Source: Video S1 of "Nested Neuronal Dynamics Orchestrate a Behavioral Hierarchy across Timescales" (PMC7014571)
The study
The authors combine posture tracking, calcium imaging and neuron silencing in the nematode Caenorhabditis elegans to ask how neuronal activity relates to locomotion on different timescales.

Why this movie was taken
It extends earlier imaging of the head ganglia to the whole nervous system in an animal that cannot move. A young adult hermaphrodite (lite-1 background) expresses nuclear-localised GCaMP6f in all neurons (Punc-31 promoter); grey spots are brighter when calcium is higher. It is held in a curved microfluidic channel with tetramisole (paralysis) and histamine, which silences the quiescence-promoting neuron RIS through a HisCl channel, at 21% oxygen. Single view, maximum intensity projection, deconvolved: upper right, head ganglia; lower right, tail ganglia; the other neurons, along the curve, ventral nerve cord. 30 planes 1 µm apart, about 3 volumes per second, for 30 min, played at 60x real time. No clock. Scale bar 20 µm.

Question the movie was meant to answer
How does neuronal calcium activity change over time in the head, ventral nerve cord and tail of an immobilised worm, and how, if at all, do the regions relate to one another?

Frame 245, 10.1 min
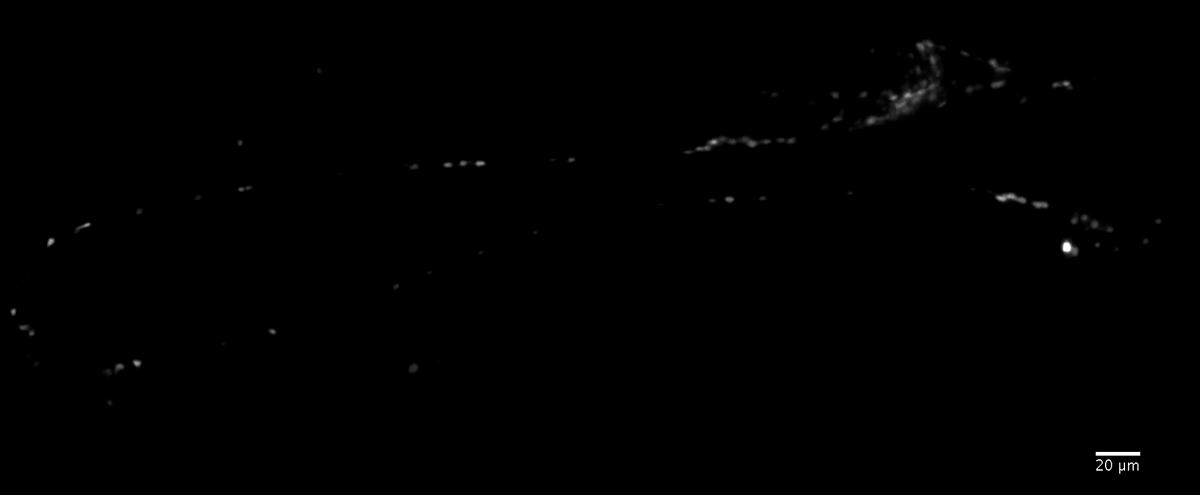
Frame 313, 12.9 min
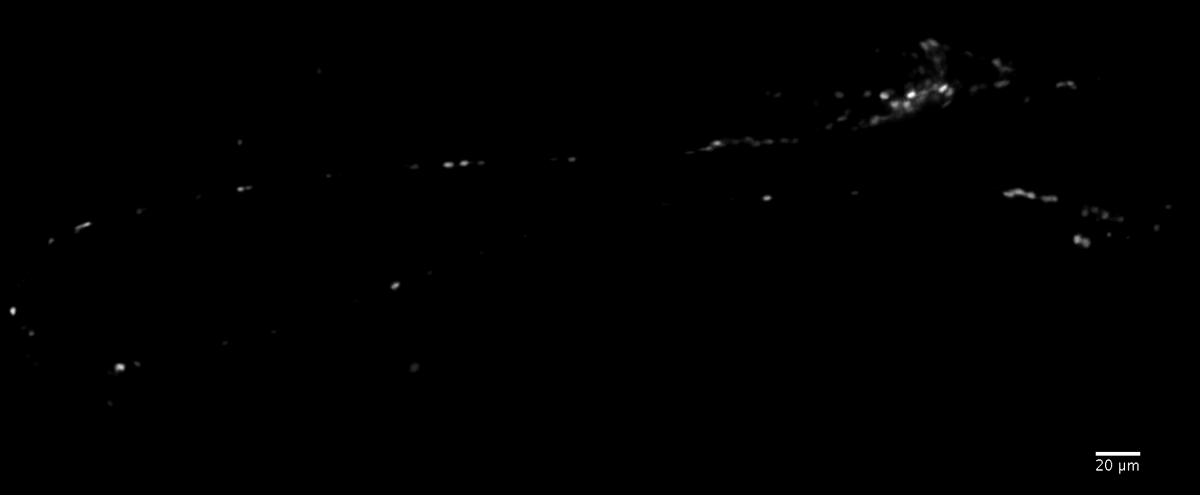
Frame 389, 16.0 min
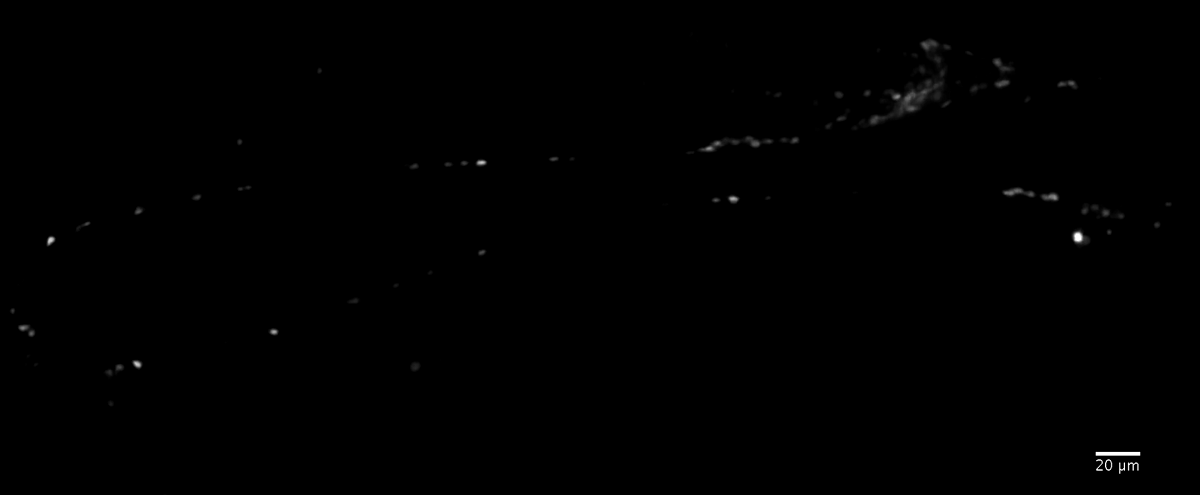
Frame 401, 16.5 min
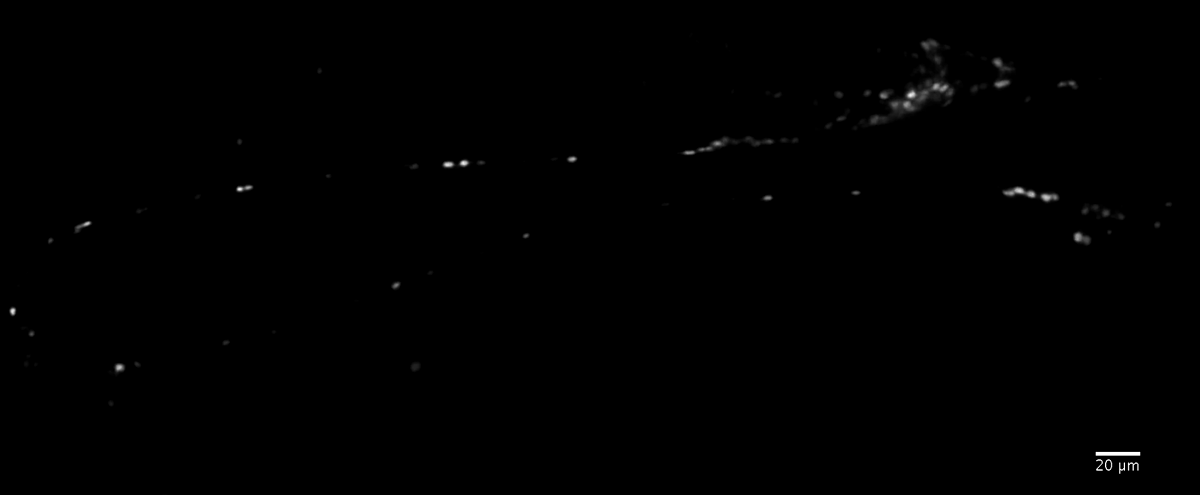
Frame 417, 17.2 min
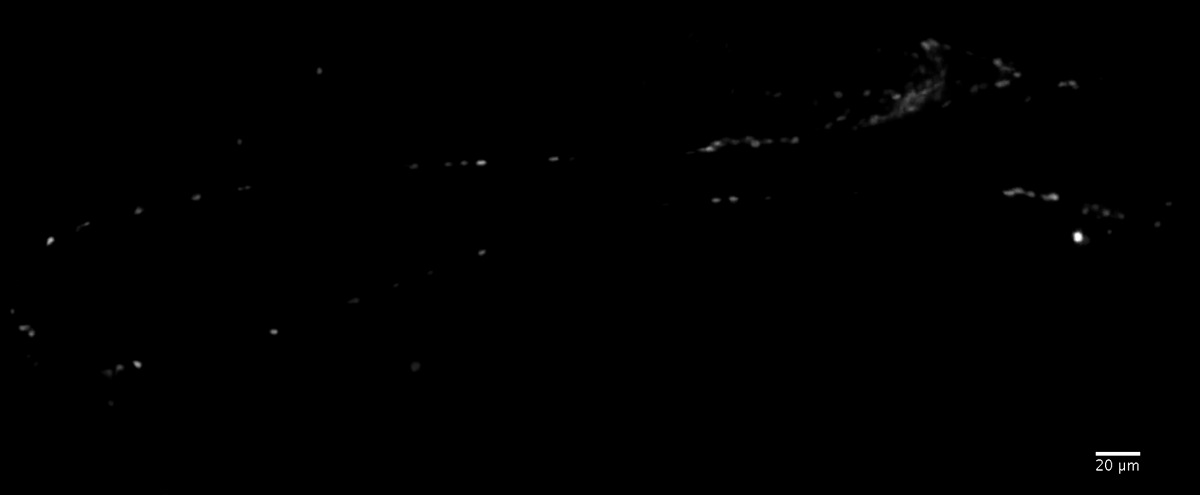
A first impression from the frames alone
A body-wide subset seems to wax and wane together inside the opposing state. Seen: within three long opposing dwells a subset is brighter about 1.1-1.3 min after onset (11.1, 18.0 and 24.0 min) than at onset or late in the dwell. It includes one cord cell behind the head, an elongated cord cell between bend and tail, the hindmost preanal cell and one or two small rear head neurons. The hindmost preanal cell is clearest at 11.1 and 24.0 min and weaker at 18.0 min. Other opposing cells are already strong at onset and then decline. Inference: the opposing state may contain a nested, shared substate, for example a fictive change of speed or a dorsal-ventral bias, rather than one command fading. The contact sheets sample each dwell only every 0.9 min or so, so both timing and co-variation need full traces.

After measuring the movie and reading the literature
Late-peaking reversal cells, but no shared hidden substate
In one paralysed worm, four picked neurons do brighten after the start of each long backward-state episode, but they do not rise and fall together: one belongs with three other slow-responding cord cells, and the other three vary on their own.

The paralysed worm alternates between two opposed body-wide activity patterns. The reader saw a few cells brightest about a minute into three long episodes of one pattern (reverse command, by comparison with the paper), and proposed a nested substate.

Against my own reading first: a simple linear integrator fails for short reversals, where two unclipped slow cells fall below its prediction in 14 and 15 of 16 events. Identity, cause and a second animal cannot be tested with this movie, and the slow cells were picked after looking.

The raw impression is partly right. All four named cells peak after onset in three of three long episodes. Non-switching cells do not follow this time course, so focus is unlikely; the preanal cell may include light from a neighbour.

Togetherness fails. The cord cell behind the head peaks 1.77, 0.55 and 0.52 min after onset; the rear-head cell at 0.78, 0.72 and 1.60. Same-episode pairings correlate hardly better than mismatched ones. The four rank at the 80th percentile of quartets, P = 0.088, and average r = -0.01 once each cell may follow the main signal with a lag. One pair, elongated cell and rear-head cell, stays positive in three of three episodes; with so few episodes a weak mode is not excluded.

The better-supported structure is graded delay. Four of 16 analysed reverse-active cells, only one of them named by the reader, trail the fast cells. A lag chosen on the other episodes improves their fit in 14 of 16 cell-episodes, and in 16 of 16 with another reference set. Clipping does not create it: artificially clipped fast cells still prefer 0-10 s. But the best lag wanders from 10 to 40 s, and some fast cells also appear to lag the second reference, so this is a continuum. In short reversals three of the four respond at less than half the fast cells' relative size in 16 of 16 events and the fourth in 14 of 16; ten of these events precede 10 min, so a threshold or a change in the worm's state are both possible. The other three named cells vary individually.

The source shows the shared state, forward-state fluctuations and SMD/DB activity around reversals, and says A-type signals were strong but not shown. Nearest known: A cells oscillate individually after ablation (PMC5780044), and AS cells rise steadily when AVA is driven (PMC6173582). What remains new is modest: graded lag in four unidentified cells of one worm.

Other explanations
1) Shared nested mode in the named four (reader). For: residual r 0.29, 27-64 positive in 3 of 3 dwells. Against: P 0.088, r -0.01 after lag, inconsistent latencies. Three dwells give low power. About 7%.
2) A different shared mode. For: residual PC1 is 41% of variance, mostly the slow-fast contrast; posterior ROIs 23, 35, 49, 51 keep pairwise r 0.26-0.69 after lag removal. Against: 4 cells found post hoc, ROI 27 between them does not join; local optics possible. About 10%.
3) Independent A-motor-neuron oscillation. For: ROI 39 peaks at 11.32/11.74, 23.47/24.38 and 26.61/27.11 min, median interval 55 s, near the roughly 50 s of PMC5780044. Against: dwell 2 shows one peak at this prominence; identity unknown. About 30% for ROI 39 only; compatible with the best account.
4) Thresholded or state-dependent recruitment (including a change near 10 min). For: ROIs 5 and 14 stay below the linear prediction in all 10 early events, ROI 39 is near zero there, and 14 is above the prediction in 2 later short events (20.25, 22.07 min). Against: no independent measure of state. About 50% as an addition to graded lag.
5) Focus, drift, clipping or bleed-through. Against: flat steady cells, unclipped slow cells, clip control. Likely for part of ROI 98; about 5% for the others.
6) Dorsal-ventral bias or fictive speed: no shared mode and no behaviour; untestable here, under 5%.

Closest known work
Nearest: PMC5780044 (opened). A-class motor neurons are individual oscillators; glued intact worms show only sporadic events in some A cells, and robust cycles of about 50 s appear after ablating premotor interneurons and B cells. Same: individual dynamics of reverse motor neurons in a still worm. Differs: identified cells, ablation, no comparison of lag to a spontaneous reverse command.
PMC6173582 (opened): AS neurons receive AVA contacts and rise steadily and synchronously when AVA is driven. Same: gradual following is plausible. Differs: optogenetic drive, two cells.
PMC7014571 (source, opened): same preparation, shared state reported, lags not.
PMC6624016, PMC13661047, PMC13246447: titles and abstract openings only, leads on stereotyped timing and clusters in head recordings. Kato et al. 2015 was not found or read.
Left as new: only a graded lag among unidentified reverse-active cord cells (4 clearly slow) in one worm, with weak recruitment in short reversals.

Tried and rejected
Rejected: the common-mode reading; a linear 20 s integrator for short reversals; a fixed lag constant or two clean classes; a duration gate as full account of ROI 39 (half-rise 50 to -4 s). Also run: onset-locked mean removal (named r 0.12, 72nd percentile; slow r 0.40), swap and permutation tests, clip control, second core, steady-cell focus check. One script failed with a syntax error and was rerun. Head and tail ROIs were not traced before about 9 min because they drift up to 47 px.

